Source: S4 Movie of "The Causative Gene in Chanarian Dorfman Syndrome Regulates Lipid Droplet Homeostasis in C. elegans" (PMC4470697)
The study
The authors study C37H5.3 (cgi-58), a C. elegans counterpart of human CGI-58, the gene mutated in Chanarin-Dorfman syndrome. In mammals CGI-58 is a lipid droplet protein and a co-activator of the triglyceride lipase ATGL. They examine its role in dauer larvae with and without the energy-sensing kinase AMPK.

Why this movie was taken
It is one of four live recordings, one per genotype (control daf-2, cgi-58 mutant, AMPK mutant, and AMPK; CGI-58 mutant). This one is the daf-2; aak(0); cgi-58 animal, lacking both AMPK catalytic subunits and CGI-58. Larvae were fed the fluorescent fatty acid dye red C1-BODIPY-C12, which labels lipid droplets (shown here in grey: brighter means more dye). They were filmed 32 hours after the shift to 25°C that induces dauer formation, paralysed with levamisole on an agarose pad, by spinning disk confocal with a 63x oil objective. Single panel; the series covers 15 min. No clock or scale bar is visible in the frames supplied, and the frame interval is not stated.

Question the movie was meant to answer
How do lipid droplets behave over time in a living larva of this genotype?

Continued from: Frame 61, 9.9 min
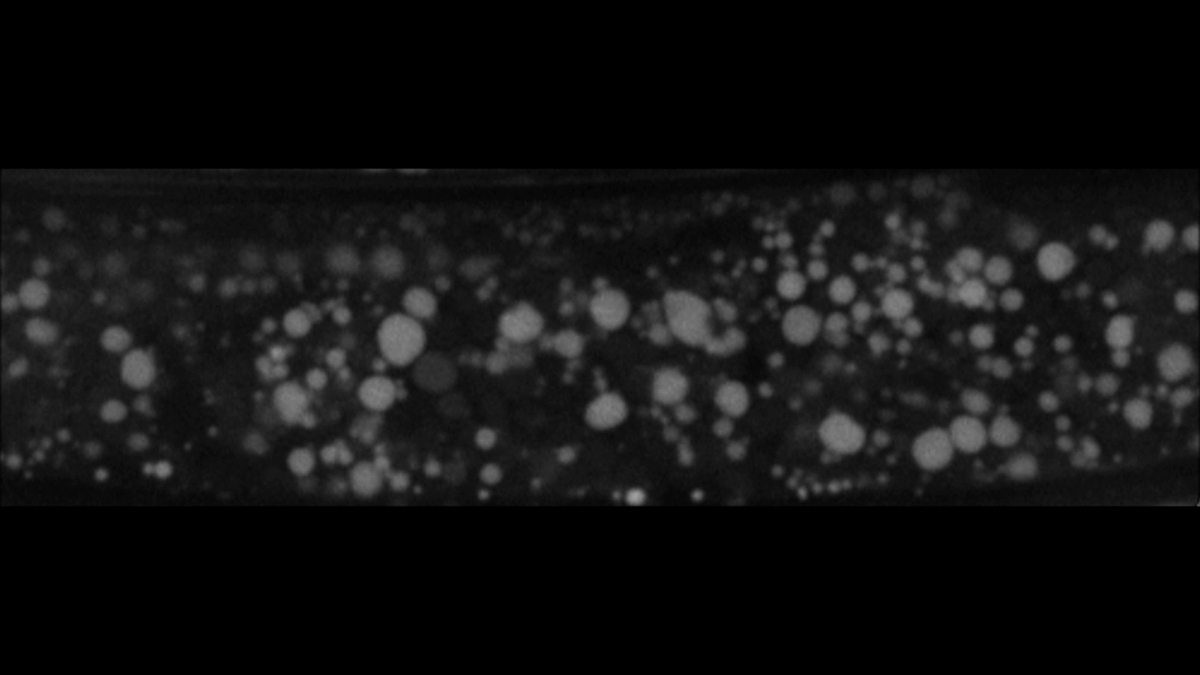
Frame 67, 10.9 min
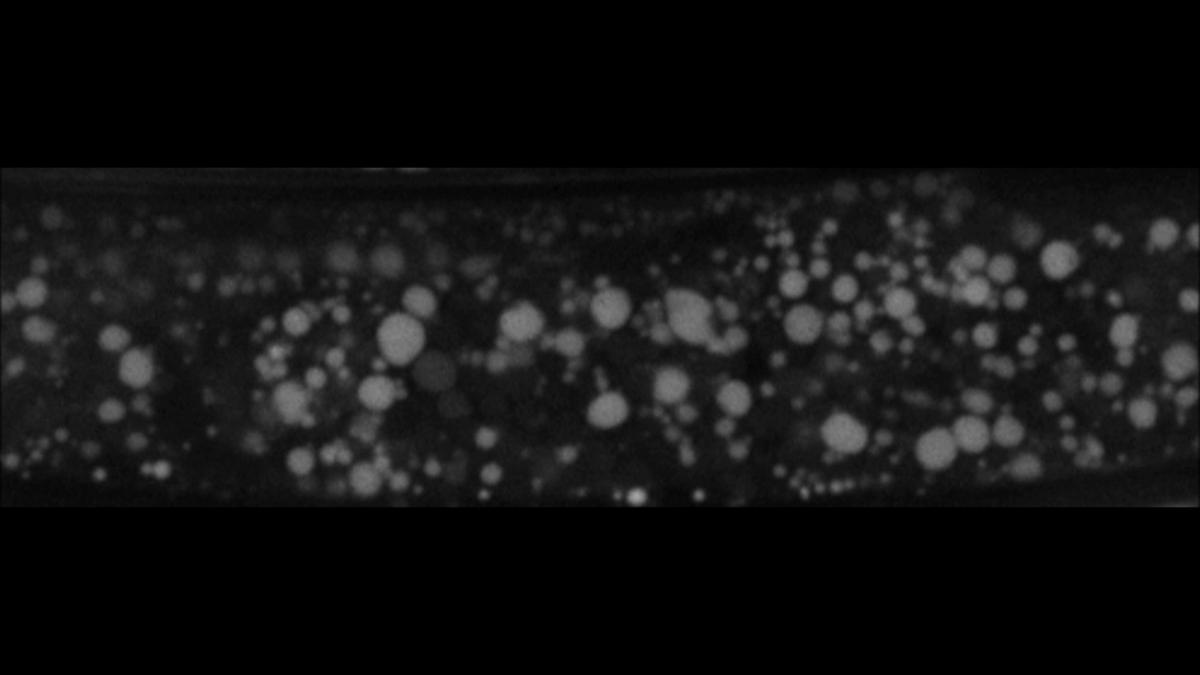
Another small merger occurs in the dense crowd of small droplets. A tiny droplet has sat in the angle between a bright droplet and its smaller neighbour; by 10.9 min it is gone as a separate body, and the neighbour has lengthened toward the place it held. Oil probably flowed into that neighbour when their monolayers ruptured. The tiny droplet kept a steady brightness through 9.9 min, so it did not drain gradually first.

The contrast with slow transfer matters. In cultured cells carrying the fat-cell protein CIDEC, small droplets pass their oil to larger ones within minutes without visible fusion of their surfaces (PMC9989828). Here, toward one end of the field, the elongated droplet still carries its smaller partner at the pole, with the neck and relative sizes preserved about six minutes after I first described them. Such directed transfer is thus probably weak or absent in this pair, although a slow leak could go unseen.

The mid-body droplet that fused shows no sign of splitting again and is slightly rounder. No large droplet visibly shrinks, so the store is changing by a few sudden joinings among many stable contacts.

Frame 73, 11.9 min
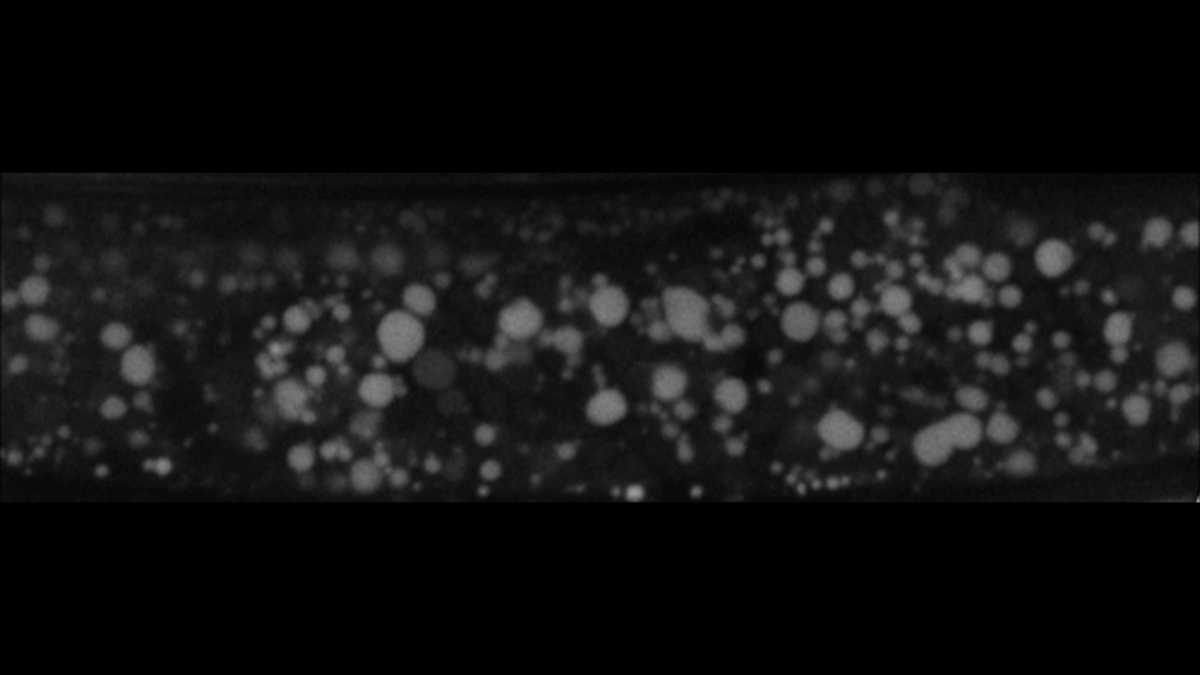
Two of the large droplets in the row near the body edge fuse. They are still separate at 10.9 min, after nearly 11 minutes as neighbours, but by 11.9 min a single evenly bright, elongated body with a shallow waist has replaced them. The dark notch between them has filled, the waist is about half as wide again as their former contact, and the whole is nearly a tenth shorter than the pair. Overlap in depth would not readily widen the join and shorten the pair while the third droplet and other neighbours keep their places. The monolayers between them have probably ruptured, opening a wide neck between the oil cores.

Rounding is incomplete, as in the slower stages of the earlier mergers in the cluster and mid-body. Stable contact evidently does not guarantee that droplets stay apart, and a long wait followed by a sudden join suggests a rare breach of the monolayers and not a steady process.

The oil is pooled rather than visibly burned, and comparison with the other genotypes is needed to implicate CGI-58.

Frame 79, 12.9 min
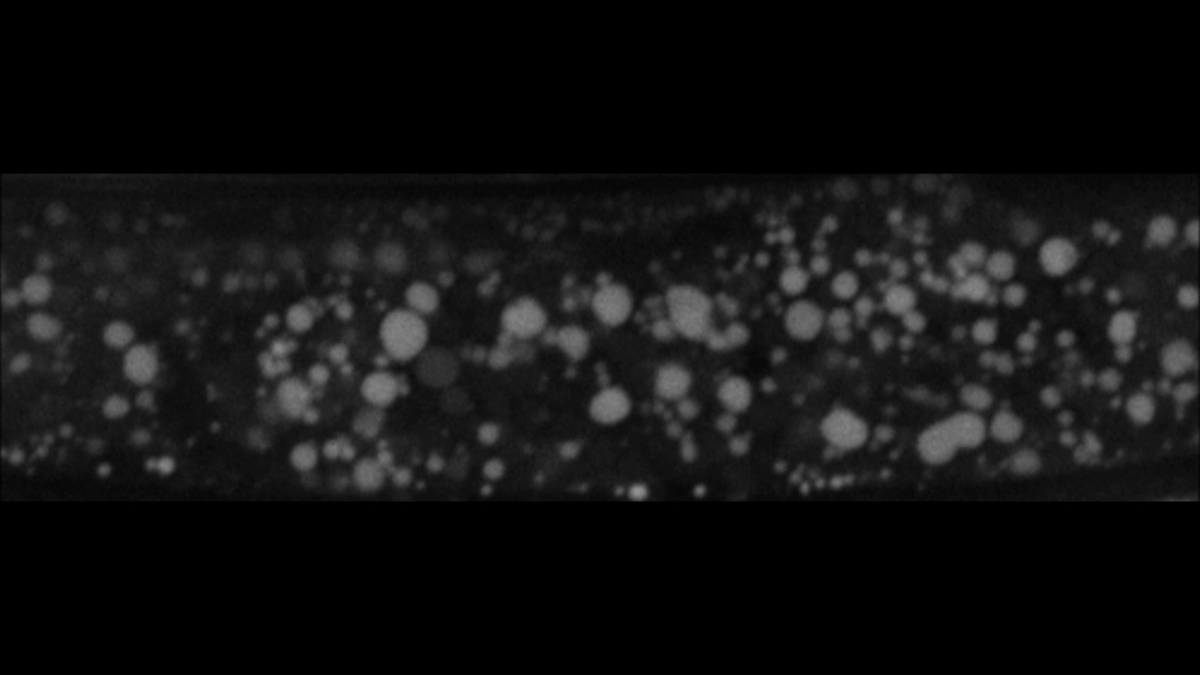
The merged body in the row near the body edge relaxes, but very slowly. Over this minute its waist widens slightly and its length falls by only one or two per cent, with the third droplet still separate beside it. Its oil cores have probably joined, since the join stays filled and continues to widen, yet the shape is held. Excess phospholipid and coat protein may lower surface tension, since two equal spheres that merge need about a fifth less surface; packed neighbours may also hold it. The earlier mid-body merger rounded more over a similar time, so the resistance differs between places.

In mid-body a droplet takes in the first of a short chain of small neighbours. At 11.9 min the small one hangs below it as a dimmer body; by 12.9 min the larger droplet is bigger and extends to the place it held, tapering to a point. The brightness appears at once, so this is probably another sudden merger.

Elsewhere, an oval droplet toward one end keeps a smaller one at its pole, with no change in the neck or relative sizes, so rapid oil transfer is not evident there.

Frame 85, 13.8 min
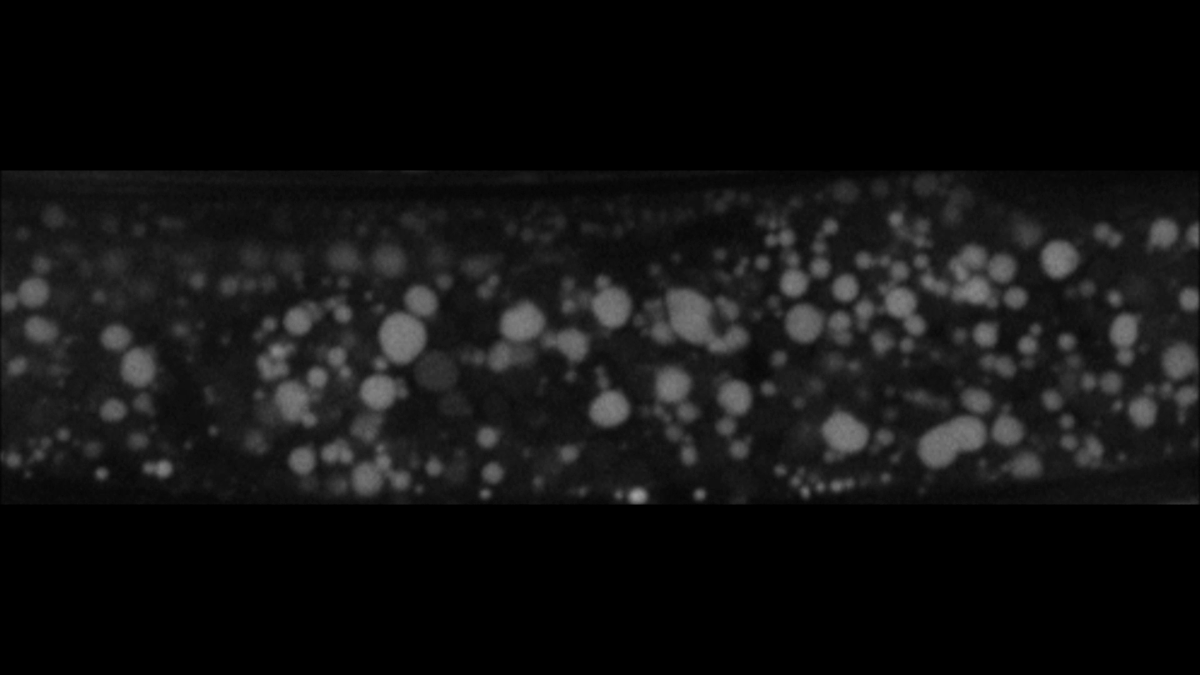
The merged body in the row near the body edge barely changes over this minute. It keeps its notch on one side, while its opposite side is nearly straight, and the third droplet remains separate. The join shows no sign of parting two minutes after it formed, so two droplets pressed together by chance are now less likely; a merged body whose rounding has almost stopped fits better. A low-tension, crowded surface or the surrounding cytoplasm must then be holding the shape. The even C1-BODIPY-C12 signal across the join cannot prove it, because two intact monolayers are far too thin to resolve and both droplets carried similar dye.

Near the droplet that overlies a dim body, two small touching droplets become one by 13.8 min. At 12.9 min they are distinct, one above the other; a minute later a single rounder body lies between their former positions, and a dark gap has opened above it where the upper one had touched the large droplet. The small pair probably fused with each other, and not with the larger droplet that the upper one also touched, so contact with a big neighbour does not decide which monolayers break.

No large droplet visibly shrinks, and the mid-body mergers remain single bodies.

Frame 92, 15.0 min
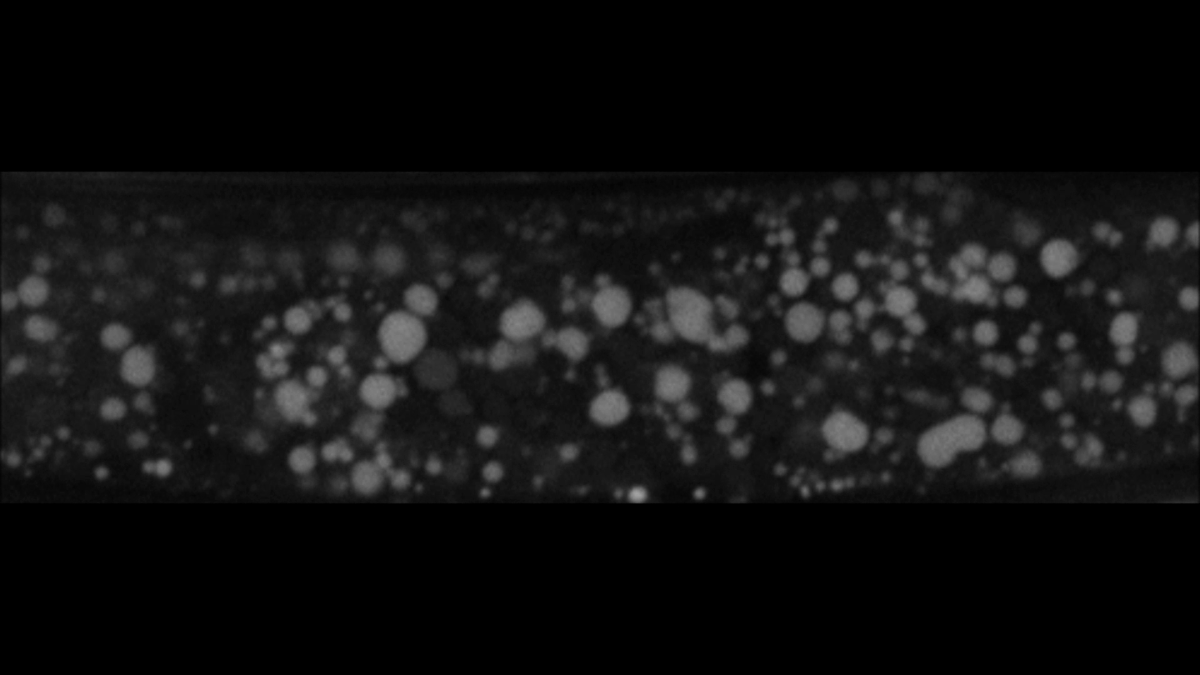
The fat store ends the recording with its recent mergers still in place. The body formed from two large droplets near the body edge keeps its elongated shape at 15.0 min, notched on one side and nearly straight on the other. Its waist is no narrower and its former partners show no sign of parting, so a joined oil core relaxing extremely slowly remains the best reading. Low surface tension, packed surroundings, or both probably hold it.

The mid-body merger is nearly round, and the body in the crowded cluster is compact with its small partner still separate. The droplet that took in a small neighbour by 12.9 min keeps its taper, and the two small droplets that joined by 13.8 min stay as one. No new merger is visible in this last minute.

Other contacts hold and no large droplet visibly shrinks. Over 15 minutes, this larva without AMPK or CGI-58 keeps its fat but repeatedly pools it: three pairs of sizeable droplets join, and several small droplets are absorbed or lost from view. Each change is complete from one minute to the next, which points to rupture of monolayers and not gradual transfer. Whether losing CGI-58 promotes this needs the other genotypes.

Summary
A larva entering dauer stores triglyceride in lipid droplets, oil cores under a monolayer of phospholipid and protein where lipases work and which keeps neighbours apart. This larva lacks AMPK, which restrains the lipase ATGL-1, and CGI-58, a co-activator of that lipase in mammals. It kept abundant, unevenly sized droplets for 15 minutes, with no visible loss of fat. The record is about one image a minute, so faster steps are not resolved.

Most touching droplets stayed separate, but three sizeable pairs fused. A pair in the crowded cluster joined between 1.0 and 2.0 min and went on shortening for minutes. A mid-body pair joined between 7.9 and 8.9 min and slowly rounded. Two large droplets near the body edge joined between 10.9 and 11.9 min and were still elongated at 15.0 min. Small droplets also merged with neighbours by 4.9, 10.9, 12.9 and 13.8 min, and a few others vanished, probably absorbed or out of focus. Merging pools oil and reduces surface; it does not burn fat.

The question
In this living double mutant, droplets mostly hold their size and position, but neighbours repeatedly coalesce, often after minutes of contact. The mid-body pair shows this best: two droplets at 0.0, 4.0 and 6.9 min, one by 8.9 min, and nearly round at 15.0 min. The pair near the body edge is separate at 6.9 min and joined at 11.9 and 15.0 min.

The other three recordings point to CGI-58. The CGI-58 mutant also fused two pairs of sizeable droplets, by about 2 and 12 min, and those bodies stayed elongated. In the daf-2 control only a speck beside a large droplet disappeared, and no pair merger was found in the AMPK mutant despite many contacts. This suggests that CGI-58 helps keep droplets apart, with or without AMPK. It is one animal per genotype, the AMPK mutant's droplets are smaller and dimmer, and the control also has oval and lobed droplets, so it is not proof. One optical plane hides overlap, and 15 minutes is too short to judge lipolysis.

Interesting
First, rounding is far slower than free oil should need: minutes in mid-body and the cluster, unfinished after three near the edge. Excess surfactant may lower surface tension, or surrounding organelles may hold the shape. That it is slow is clear; the cause is a guess. Fast z-stacks with a coat-protein marker could test it; fused volume should equal the sum of the pair.

Second, a dim sphere beside a large bright droplet stays dim, and a fainter one nearby brightens gradually from about 3 min, perhaps drifting into focus. Similar dim bodies occur in the control. Gut granules take up BODIPY fatty acids strongly in wild-type worms (PMC3004847), so they are not an obvious match; droplets that took up little dye are another guess. Lysosomal and droplet-coat markers, plus label-free lipid imaging, would tell.

Third, tiny droplets usually keep their brightness for minutes against larger ones and then vanish or join within one minute. Merging may therefore depend on rare monolayer rupture rather than gradual transfer; in protein-free droplets, monolayer fusion is the slow step and phospholipid composition sets its barrier (PMC12692553). Confidence is moderate. Contact lifetimes across genotypes, and photobleaching one partner, could test this.

